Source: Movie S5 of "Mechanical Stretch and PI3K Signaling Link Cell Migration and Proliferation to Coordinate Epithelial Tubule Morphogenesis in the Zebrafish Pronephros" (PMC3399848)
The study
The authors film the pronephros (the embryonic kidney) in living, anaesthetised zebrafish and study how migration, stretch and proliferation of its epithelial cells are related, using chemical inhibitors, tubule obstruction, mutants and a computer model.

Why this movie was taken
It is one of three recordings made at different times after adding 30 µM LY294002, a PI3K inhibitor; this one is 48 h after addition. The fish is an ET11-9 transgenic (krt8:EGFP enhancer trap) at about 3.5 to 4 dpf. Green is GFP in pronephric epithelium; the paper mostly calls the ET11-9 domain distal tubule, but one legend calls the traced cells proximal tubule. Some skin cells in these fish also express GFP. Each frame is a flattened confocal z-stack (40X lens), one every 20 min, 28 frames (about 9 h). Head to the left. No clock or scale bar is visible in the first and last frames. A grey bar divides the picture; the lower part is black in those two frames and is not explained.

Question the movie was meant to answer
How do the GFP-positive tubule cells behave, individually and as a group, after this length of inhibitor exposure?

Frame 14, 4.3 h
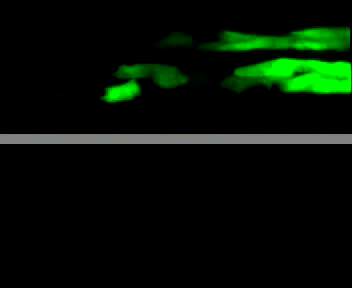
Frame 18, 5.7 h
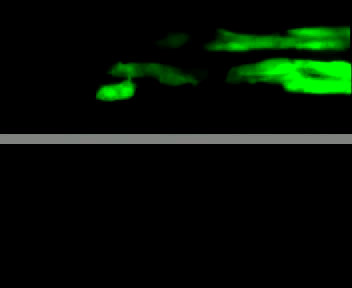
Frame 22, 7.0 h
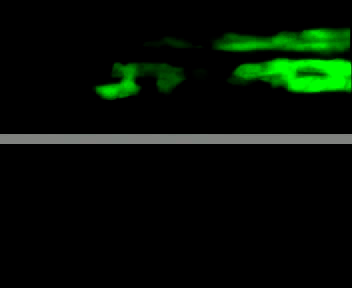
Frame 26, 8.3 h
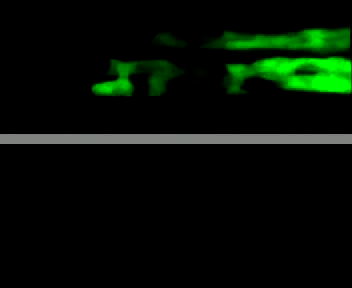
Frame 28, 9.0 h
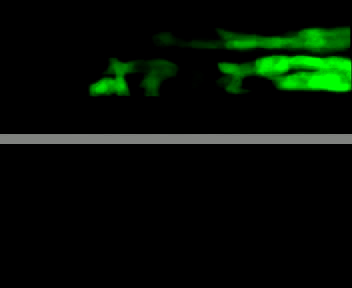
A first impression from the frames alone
A nearly stationary, very faint GFP patch persists inside the apparent gap. Seen: a barely detectable patch lies at almost the same place in the gap in many frames from about 3.3 h (for example 4.0, 5.3, 7.0, 7.7 and 8.3 h, with a trace at 9.0 h), while the fronts on either side lengthen and withdraw. Earlier, thin processes from both sides point into this region. Inference: the gap may contain at least one tubule cell with low GFP, so the tubule need not be broken there. A remnant of basement membrane or membrane left by a retracted process, out-of-focus tissue or autofluorescence could look the same. Its stillness contrasts with the active edges beside it.

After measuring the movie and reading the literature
Dim signal hidden in a kidney-tubule gap
In one filmed fish, a gap that looks empty in a glowing kidney tubule contains very dim signal, probably a dim tubule cell nearly erased by the movie's contrast and compression; whether the tubule is intact there could not be tested.

Whether the tubule is unbroken at this gap cannot be tested from the movie: it is a projection with one label, so depth, junctions, lumen and cell number are invisible. What can be tested is whether the gap is empty, and in this one gap of one fish it is not.

Faint signal fills up to 44% of a gap window while control windows are zero in all but one small case. It is not edge blur: at 10-13 px from bright tissue, 2-25% of gap pixels carry signal in frames 3-22, against at most 1.4% elsewhere. It is detached from both fronts in 13 of 28 frames, and signal spans the whole gap in 2 of 28.

The description needs correcting. The patch is present from frame 3, not 11. It is not shown to be still: it shifts left by about 8 px overall, most of it between frames 9 and 14, and rises about 11 px by frame 21, while the bright cell at left is about 3 px lower than at frame 3. Its shape changes from strip to bar to disc. Its right edge stays on a codec-block border in 10 of 12 frames, so its fixed look and its outline are partly compression. The contrast between a still patch and active edges falls away.

What the signal is remains inference. I favour a dim cell, or cells, of the same tubule, nearly erased by contrast clipping (0.65). Two of two published stills of this recording (Fig 3M,N) show a broader faint shape in the gap, already at the start. The one similar gap with its background kept, in Movie S4, holds dim on-axis signal in 5 of 5 frames, though light between the tubules is also raised there. The Methods say contrast was adjusted.

Against this, bridging is rare, a second faint isolated signal appears far from bright tissue in frames 10, 11, 13 and 14, and this movie's upper-tubule gap, bridged in 14 frames, falls to zero in ten. No isolated patch recurs in the 5 other movies opened. A lamella from a neighbour (0.18) and a cell at another depth (0.10) stay open. There is no untreated control of this age, so nothing here ties the patch to the inhibitor.

The nearest known result is in the source paper: it prints this gap without comment, and its S2 legend explains another apparent gap by non-fluorescent cells. Mosaic cell types are known in the duct (PMC1781496), and true laser-made gaps also draw protrusions from both sides (PMC6131511), so protrusions do not decide. What is left is a caution: black in this movie does not mean absent tissue. Raw stacks with a pan-tubule stain would settle it.

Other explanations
(a) Thin lamella of the arch cell or of the right-hand front: about 0.18. For: bridging in frames 8-12; faint area abuts the arch in Fig 3N. Against: detached in frames 21-28 while the left front withdraws, though a thin link could be clipped.
(b) Cell at another depth, such as a GFP-positive skin cell: about 0.10. For: skin cells express GFP in this line; faint isolated spot elsewhere. Against: on-axis position; depth untested.
(c) Out-of-focus or scattered light: about 0.04. Against: halo test.
(d) Membrane or basement-membrane remnant, or autofluorescence: about 0.03. No positive evidence; shape changes argue against, but shape is partly codec.
(e) Pure codec ghost: below 0.01 for existence (Fig 3M,N show it), but a likely cause of its seeming fixed in x.
GFP-negative cells filling the rest of the gap (as the S2 legend says for another line) are compatible and untested.

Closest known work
PMC3399848 (source, opened): nearest. Same fish printed in Fig 3M,N, and the S2 legend gives the same kind of explanation for another gap. Left as new: only the measured presence of low signal in this one gap.
PMC1781496 (opened, passages): multi-cilia and principal cells form a mosaic in the distal duct; so cells a reporter misses are expected. Differs: no drug, earlier stage, no live gap.
PMC6131511 (opened, passages): laser-made duct gaps, where bordering cells extend protrusions to close the gap. Differs: true breaks; here a break is neither shown nor excluded.
Not opened (search abstracts only): PMC9455417, PMC9322613, PMC6478698. Ref 12 of the source (earlier migration paper) was not found; a guessed id opened an unrelated paper.

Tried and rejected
Noise (controls zero). Edge halo. Frozen codec block as the source of the signal: only 28-63% of pixels in block x192-207, y64-79 are unchanged between frames 16-28; kept as shaping edges. Stationary behaviour and onset at frame 11. Drift correction: not applied, because x estimates differ by region; y drift peaks near 4 px and is smaller than the patch's about 11 px rise. Bleaching as the reason for the late fade: arch 96 to 48, band 156 to 209 to 161, so not uniform and left open. Scale in micrometres: not attempted.

